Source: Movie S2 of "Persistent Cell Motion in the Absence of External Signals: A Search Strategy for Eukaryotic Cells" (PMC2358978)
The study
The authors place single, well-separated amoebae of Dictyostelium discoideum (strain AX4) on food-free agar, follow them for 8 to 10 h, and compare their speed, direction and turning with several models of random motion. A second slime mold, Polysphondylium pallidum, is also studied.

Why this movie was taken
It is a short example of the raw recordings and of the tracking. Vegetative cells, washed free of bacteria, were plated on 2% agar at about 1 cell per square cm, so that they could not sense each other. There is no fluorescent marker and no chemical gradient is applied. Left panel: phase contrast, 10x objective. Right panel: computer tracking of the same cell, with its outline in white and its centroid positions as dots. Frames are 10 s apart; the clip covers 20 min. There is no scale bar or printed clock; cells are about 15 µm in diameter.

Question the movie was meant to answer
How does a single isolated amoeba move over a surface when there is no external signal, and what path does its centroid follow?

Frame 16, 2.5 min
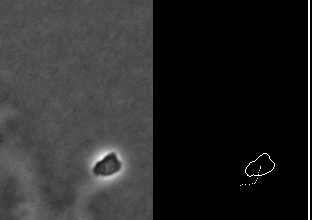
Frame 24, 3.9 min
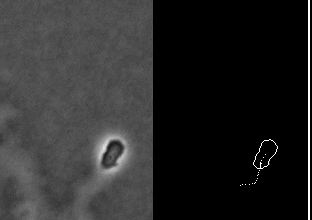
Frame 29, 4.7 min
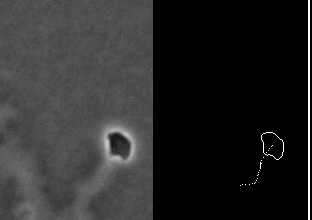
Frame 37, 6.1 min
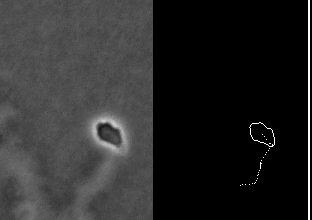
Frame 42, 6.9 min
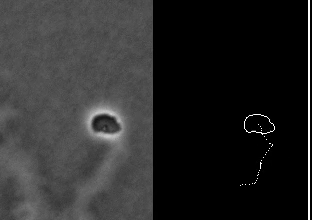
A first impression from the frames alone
The cell's track is optically thinner than its surroundings, as a groove or depleted liquid film would be. The frames show a lasting bright band behind the cell, with darker patches beside it, clearest inside the bends from about 7.7 min on. The cell itself is dark with a bright halo, so the contrast appears to be positive phase. In positive phase contrast, added material on the surface normally looks darker, while a thinner layer looks brighter with a dark surround. My inference is that the amoeba has thinned the water film or pressed a shallow groove into the agar, rather than mainly laying down slime. This would be a lasting mechanical or capillary memory of where the cell has been. Defocus can reverse the contrast, so the sign is suggestive only.

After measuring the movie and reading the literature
Crawling amoeba leaves a lasting dent-like track
In both movies available, a single amoeba crawling on bare agar leaves a band that looks optically thinner than its surroundings, fades a little over some minutes and then lasts; a shallow dent in the gel is the likeliest cause, but its height was never measured.

No one measured the height of this track, refocused through it or stained it, so its cause is untested. What can be seen is clear. As the amoeba moves across the agar, it leaves a pale band with darker sides. Comparing each spot before and after passage, the band brightens by about 17 grey levels on 79 and the strip just outside darkens by about 6; agar farther away hardly changes. This holds in 2 of 2 movies, one cell each, and in every minute-long stretch measured: 13 of 13 and 11 of 11 for the bright core.

The dark sides are mostly the optical halo of the band: one core-minus-halo rule explains 93% and 91% of the pattern. One detail disagrees, because in this movie the sides do not fade when the core does.

The cell is dark with a bright halo, and the track is the reverse. In simulated phase contrast, less optical path gives a bright centre with dark sides. Of 432 settings, 361 did so, 71 were unclear and none gave the exact reverse. The sign flips only by about 60 µm of defocus. 'Optically thinner' is therefore likely, given assumed optics.

The fresh band is brighter by about a quarter and fades over five minutes to a lasting level. The fading remains when distance from the moving cell is held fixed, so it is not the cell's halo leaving. An older track is unchanged for 20 min. I infer that a free liquid film would level in seconds, so the film version of the first reader's idea is unlikely. A gel dent that partly recovers fits better. A rough scaling suggests tens of nanometres.

Some evidence does not help. Brightness seemed to rise with how long the cell stayed, but over independent stretches this was not established (p 0.42 and 0.05), so I do not use it. Fine agar texture survives well in this movie, but less well in the other, which leaves room for deposit or removal of a coat.

The nearest known result is in Myxococcus, where phase-bright trails were furrows lined with matrix, 41 nm deep for single cells; its slime is also described as phase-bright. Slime is thus the main rival. Dictyostelium leaves membrane trails and pushes down on gels. The source paper does not discuss the track where I read it. What is new is a known kind of mark in another organism, in two cells. Neither movie tests whether cells sense it.

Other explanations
1. Phase-bright slime or membrane deposit with little or no dent: ~25%. For: Myxococcus slime trails are described as phase-bright; Dictyostelium leaves labelled trails; lower texture correlation in S1. Against: denser added material should be dark. Not excluded: a very low-index or surface-altering deposit. Untested: staining.
2. Depleted liquid film (other half of the first reader's idea): ~10%. For: same optical sign. Against: a free aqueous film with a dip ~9 µm wide should level within seconds (inference), yet the band lasts >13 min. A film pinned by an altered surface is not excluded.
3. Removal of a residual surface coat: ~8%. For: same sign, permanent; lower texture correlation in S1. Against: texture kept in S2; no natural reason for early partial fading.
4. Defocus reversal, halo after-image or display artefact: ~3%. Against: sharp cell, stable simulated sign, fading at fixed distance from the cell, old tracks present at frame 1, 2 of 2 movies.
5. Thick deposit with wrapped phase: ~1%. Simulated added strips up to 7 rad did not give a bright centre with dark sides; wide smooth ones were not simulated.

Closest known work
Nearest: PMC4881031 (opened in passages). Myxococcus xanthus on solidified medium leaves phase-bright trails that profilometry showed to be furrows (41 nm for single cells, ~300 nm for wide paths at the air surface), lined with extracellular matrix. Same: lasting phase-bright trails on gel. Differs: bacteria, height measured, trail following shown. Left as new: a similar phase-bright track behind single Dictyostelium cells, 2 of 2, with its fading time course.
PMC5253354 (opened in passages): microfabricated furrows appear phase-bright and steer bacteria; PDMS, not agar marked by amoebae.
PMC12887596 (opened in passages): Dictyostelium membrane trails and migrasomes under agarose or on glass; deposits, not a depression.
PMC3762859 (opened in passages): Dictyostelium pushes down under its centre and pulls up at its ends; a possible mechanism, but the gel after the cell leaves is taken as undeformed.
PMC8257581 (opened in passages): footprints guiding cells on patterned surfaces.
PMC9197732 (opened in passages): adhesion review; no agar tracks in the passages returned.

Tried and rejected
Dwell-time dependence as evidence for denting: withdrawn after the independent-stretch test. Own threshold segmentation jumped to wrong objects and was replaced by the authors' outlines. Fading as an effect of the cell's halo moving away: rejected at fixed distance. Sign reversal by defocus or ring choice: not seen within the ranges simulated to 20-30 µm, seen at 60 µm. Global brightness drift: none. Camera pattern as source of texture: cross-movie correlation peaked at 0.05, but crop positions are unknown. Ten literature searches found no dent-like Dictyostelium track on agar; older non-open papers cannot be excluded.

